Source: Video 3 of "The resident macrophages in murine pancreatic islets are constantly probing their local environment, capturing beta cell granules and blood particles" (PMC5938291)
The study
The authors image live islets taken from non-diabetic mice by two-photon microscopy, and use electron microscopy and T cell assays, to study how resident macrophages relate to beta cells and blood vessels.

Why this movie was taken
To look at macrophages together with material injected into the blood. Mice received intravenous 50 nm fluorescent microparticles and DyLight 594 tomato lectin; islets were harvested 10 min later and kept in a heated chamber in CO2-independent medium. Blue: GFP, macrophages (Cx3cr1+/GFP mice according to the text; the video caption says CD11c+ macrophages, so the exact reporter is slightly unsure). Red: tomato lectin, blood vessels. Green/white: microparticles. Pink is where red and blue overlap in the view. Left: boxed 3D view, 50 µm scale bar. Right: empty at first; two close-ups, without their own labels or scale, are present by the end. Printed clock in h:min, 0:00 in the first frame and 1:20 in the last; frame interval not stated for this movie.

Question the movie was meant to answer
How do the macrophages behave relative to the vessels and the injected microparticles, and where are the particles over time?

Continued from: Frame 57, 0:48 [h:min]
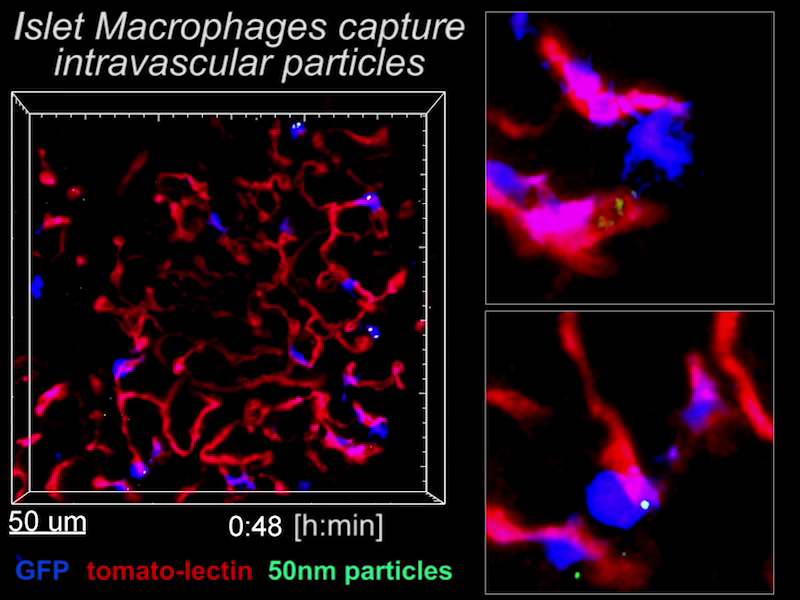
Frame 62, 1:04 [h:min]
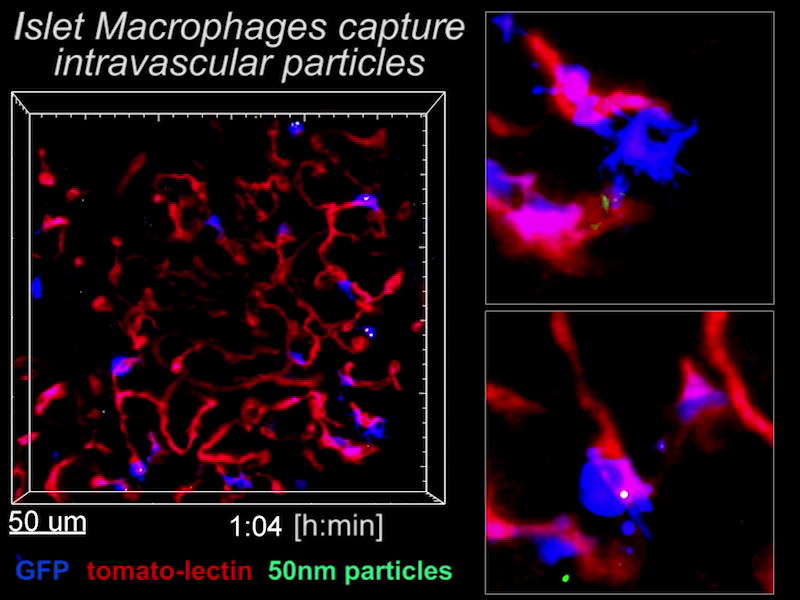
The lower-right macrophage consolidates its contact with the particle-bearing vessel: the fine threads at its edge give way to one thicker stalk by 1:04, whose tip overlaps lectin and a few faint specks. Its free side opens into angular arms around small gaps, so one contact is being reinforced while other projections turn over, probably by local actin assembly and retraction. The brighter particle clump stays beside the stalk tip and the fainter one remains further along the vessel, so there is still no transport into the cell body.

A separate process hangs from the GFP-covered part of the opposite capillary at 0:56 and is largely gone by 1:04, so it may belong to a second perivascular macrophage.

The lower-edge macrophage pushes out blunt projections by 1:04. Its spot shifts about 3.5 µm relative to the vessels, with the reshaping cell, while the loose particle nearby shifts only about 1 µm, favouring cell-bound cargo over a particle merely lying in the vessel.

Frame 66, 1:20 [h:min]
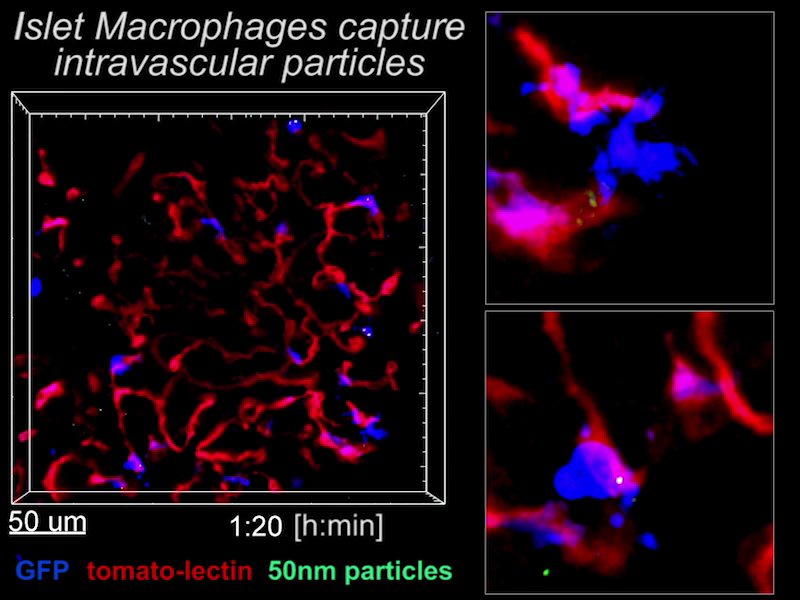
The macrophages end this replay still anchored to their vessels, and only their free surfaces have been rebuilt. The lower-edge cell briefly puts out a small tuft at 1:12, then bulges a smooth lobe away from its capillary by 1:20, probably as its actin-rich cortex rearranges. Its bright spot stays on the lectin-overlapping side, so cargo and shape change remain uncoupled. Allowing for tissue drift, the nearby loose particle and this spot each shift by about 2.5 µm here, so my earlier argument from their relative movement is weak; persistence is the better evidence for capture.

The lectin overlap follows this cell's rounded outline, which may mean the cell has bound or taken up lectin itself. Overlap therefore does not securely mark the vessel wall.

The lower-right macrophage opens its angular arms, then merges them into lobes, while its stalk thickens and one arm lies on the opposite capillary. Specks overlap the stalk around 1:12 but by 1:20 particle signal lies only beside its tip, without entering the body: durable contact, but still no demonstrated uptake.

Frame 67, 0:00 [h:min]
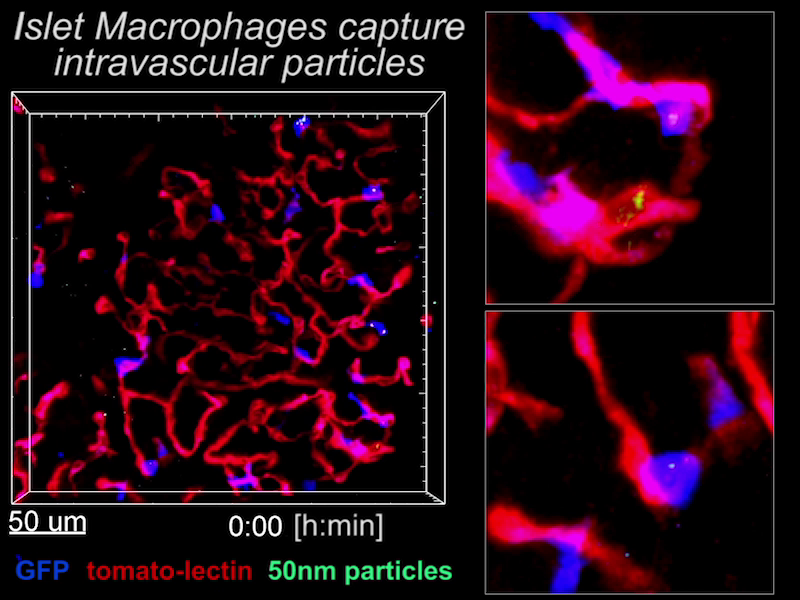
The clock is back at 0:00, so this is another replay: the macrophages have not rounded up and the vessels have not recovered.

Seen again, the starting anatomy gives the lower-right macrophage a possible route. The compact cell sits at a capillary bend, and a faint lectin-marked strand, probably a thin or poorly labelled capillary, runs from that bend toward the particle-bearing vessel. By 1:20 the strand is no longer visible and part of the cell body occupies its upper region, but the stalk meets the vessel about 9 µm from the strand's foot. The cell may have begun its spread along an existing vessel, probably by actin-driven protrusion, yet its final contact was not simply made along that strand. Loss of lectin signal and tissue drift make the path uncertain.

The particles already lie within the lectin outline of a looped vessel, so delivery by blood before imaging explains their position. The pale spot over the lower-edge macrophage, which contains particle signal, keeps earlier uptake possible without proving it; the one over the lower-right cell is mostly lectin and says less.

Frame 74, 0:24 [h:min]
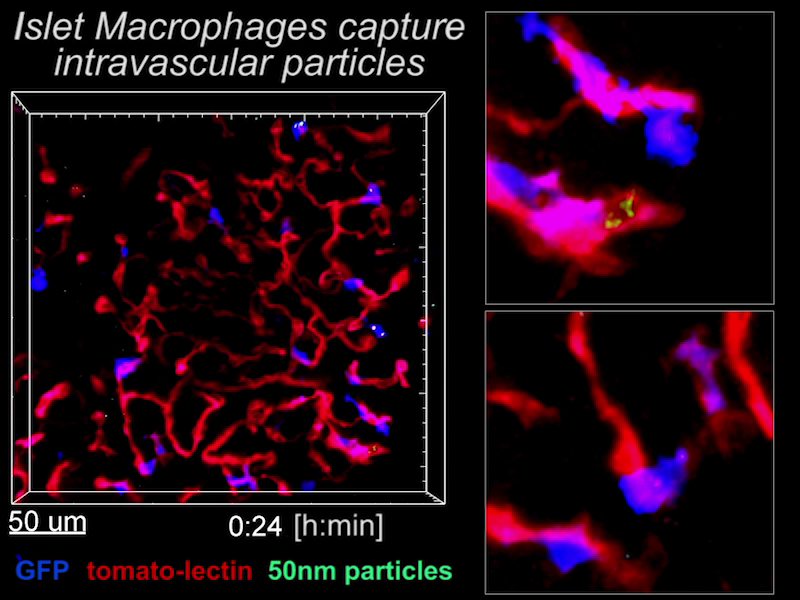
The macrophages reshape early along capillaries rather than simply out into open tissue. The neighbour of the lower-edge cell shows this best: at 0:00 it is a triangle below a bare lectin-marked stub, and from 0:16 GFP spreads up that stub into a forked tip. Its later withdrawal at 0:40 is then a retreat from vessel it had only just covered.

The lower-right macrophage bulges toward the faint strand I proposed as its path, but the strand has already dimmed by 0:16, before most of that spread. The cell therefore did not hide it, and guidance along it remains a guess. One limb of the particle-bearing loop fades too while thicker capillaries stay bright, so uniform bleaching is unlikely; collapse without flow or depth drift is more plausible.

The macrophage already on that loop raises a short point into the gap by 0:24. The particle clumps regroup at the edge of its GFP overlap, so it is better placed to sample them than the cell opposite, though no uptake is seen.

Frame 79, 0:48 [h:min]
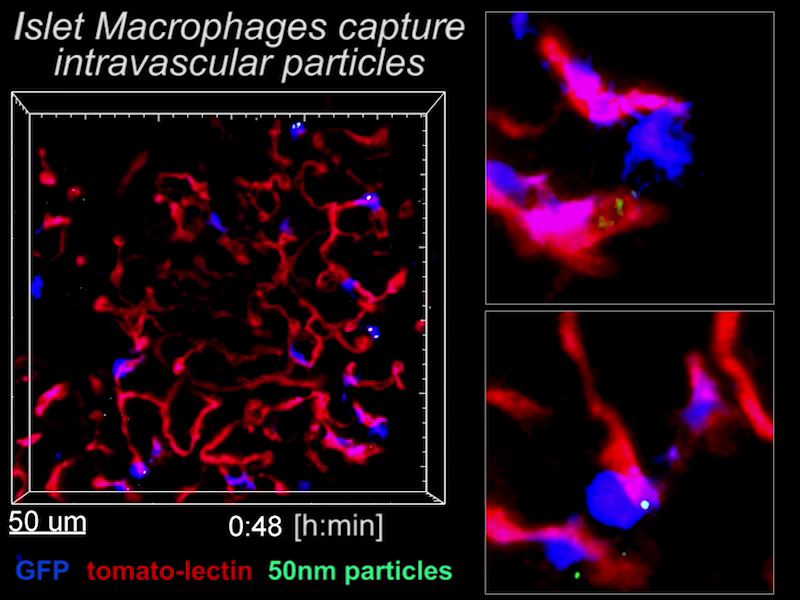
The lower-edge macrophage acquires its cargo first and rearranges its body afterwards. At 0:24 the cell is angular, with lectin overlap across much of its body. The bright particle spot appears abruptly over that overlap as the clock reaches 0:32. Only then does the body bulge away from the capillary, leaving the overlap and the spot together at the vessel-side base, so the cargo probably stays anchored there while cortical actin reshapes the rest. The loose particle nearby appears one step, about four minutes, after this spot, which weakens a shared focus shift and modestly favours capture, though loose material could still have arrived from elsewhere.

The neighbour keeps its forked tip through 0:32 and then withdraws rapidly around 0:40, exposing the lectin-marked stub.

The lower-right macrophage frays its edge until fine tips approach the particle-bearing vessel by 0:48. A pale point near one tip may be a particle, but the main clumps stay over lectin.

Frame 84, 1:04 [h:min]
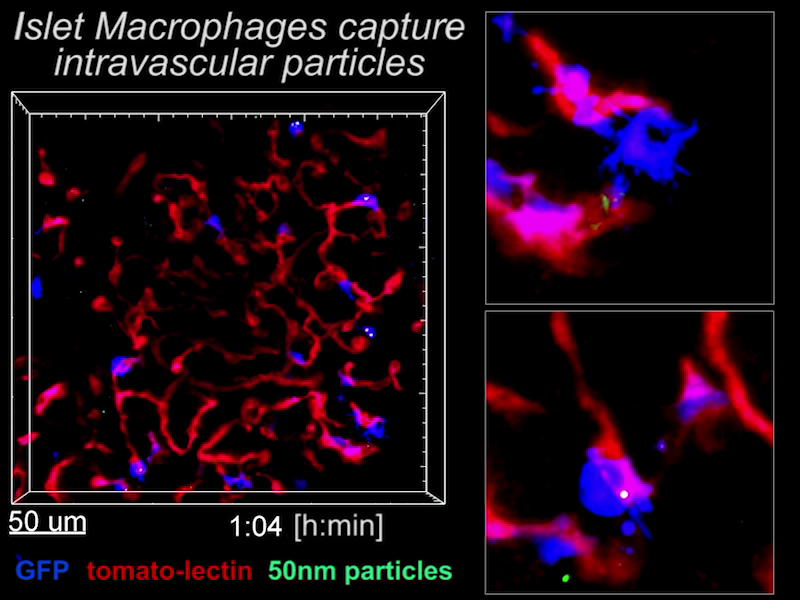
The lower-right macrophage turns a scatter of trial contacts into one main one: its thin, beaded tips at 0:56 resolve by 1:04 into a thicker stalk reaching the particle clump, with faint specks at its tip. Such selection probably reflects actin assembly stabilising one protrusion while others retract, though nothing shows cargo moving inward. GFP covering the opposite capillary briefly drops a branch into the gap, then withdraws it while keeping a thin, knob-tipped projection on its far side, which supports a second perivascular macrophage there.

The lower-edge macrophage extends blunt projections beside its spot, which shifts from near the rim to within the cell outline. The capillaries and loose particle drift together, whereas the spot moves further with the body, modestly favouring cell-held cargo over lumen debris.

Its neighbour sends GFP back along its lectin-marked point at 0:56, then shortens into a triangle with that point, so the lectin there may be cell-bound rather than the vessel stub I described.

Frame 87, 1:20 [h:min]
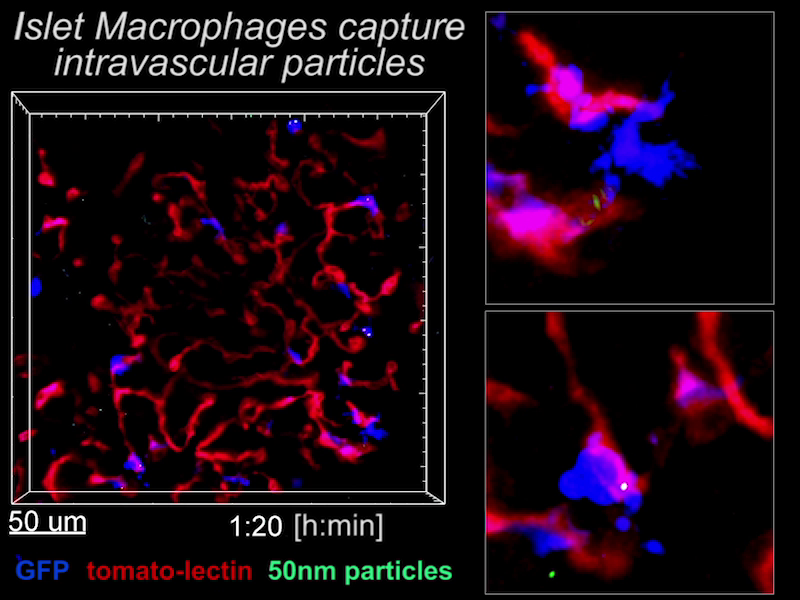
Over these 16 minutes the lower-edge macrophage reshapes around a steadier inner region. Lectin overlap rims an oval GFP-rich zone, perhaps the nucleus or a vessel in section, and the particle spot holds beside that rim while a brief tuft comes and goes and a lobe bulges from the far side. The cargo is therefore probably tethered near the vessel-side region while cortical actin deforms the rest, though a particle lodged on the vessel wall would look similar. The projections below it thin into rounded GFP-positive pieces, and one further away grows by 1:20; they may be process tips or parts of another cell.

The lower-right macrophage's broad join to its original capillary narrows to a slim arm as its stalk toward the particle-bearing vessel thickens, so its hold on the first vessel is being remodelled. Specks overlap the stalk tip around 1:12 but not at 1:20, and none moves inward.

Elsewhere, cargo is not equally stable. The side macrophage keeps both spots; its visible GFP shrinks only a little here, completing a gradual fall to about half its starting area, which focus drift, fading or real shrinkage could explain. In the capillary-bound cell below the upper edge, a spot that was bright at 1:04 dims to a faint point while its GFP persists.

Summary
Islet capillaries, marked by perfused tomato lectin, thread through unlabelled endocrine tissue, and most resident GFP-positive macrophages sit on or near them. This position would let macrophages sample blood-borne material. At 0:00 a few already carry bright particle spots, so some uptake probably preceded imaging.

Over 80 minutes most macrophages keep their stations but reshape, probably through actin-driven protrusion and retraction. A few do move: one cell shifts about 13 µm onto a vessel by 0:24, and another GFP-positive cell leaves its capillary around 0:32 and is gone from view by 0:40. The lower-edge cell shows a bright spot from 0:32 and keeps it through rounding, probing and lobing to 1:20. The lower-right cell spreads from the start, frays near 0:40, and by 1:04 has a stalk touching a particle-bearing vessel. A few specks overlap the stalk tip around 1:12 but not at 1:20.

Retention is not uniform: the upper-right cell's spot dims to a faint point by 1:20, while a side cell keeps both spots as its visible GFP falls gradually to about half. Lectin signal weakens, by about half in the brighter vessels, and the tissue drifts, so late positions are less certain. The close-ups show two states per clock reading, so they probably sample about every four minutes.

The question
The movie answers partly. It clearly shows most macrophages staying beside vessels while their surfaces keep changing (overview, 0:00 against 1:20). Particles lie in three places: on a minority of macrophages from 0:00, over lectin-marked vessels, and as specks away from both. The best case for capture is the lower-edge cell, whose spot appears abruptly at 0:32 and persists to 1:20, although a fainter point at 0:00 leaves its first uptake uncertain. The lower-right cell shows apparent contact and brief overlap without visible transfer inward. Particle signal on its target vessel drops to about a third by the end, but the drop begins before clear contact and lectin fades there too, so removal by the cell is not shown. The on-screen title states capture of intravascular particles, but these views prove neither entry into the lumen nor internalisation.

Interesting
First, the lower-right macrophage replaces fine tips (0:48–0:56) with one thick stalk at the particles. It may stabilise productive contacts. I am moderately sure of the change, but not that particles cause it. Compare contacts on particle-bearing and particle-free vessels, with and without actin inhibitors.

Second, lectin overlap follows the lower-edge cell's rounded outline, and its spot stays on that side. The cell may have bound or ingested lectin, or may be pressed against endothelium. Confidence is low. Test with an independent endothelial marker, an endosomal marker and electron microscopy.

Third, one GFP-positive cell appears to travel about 18 µm in eight minutes while its neighbours stay put. Only two or three time points show it, so I am unsure it is one cell. It could be a migrating macrophage or a monocyte, since patrolling monocytes express CX3CR1 and crawl on endothelium [PMC8485030]. Faster imaging with a monocyte marker would tell them apart, and would show whether such cells also pick up particles.

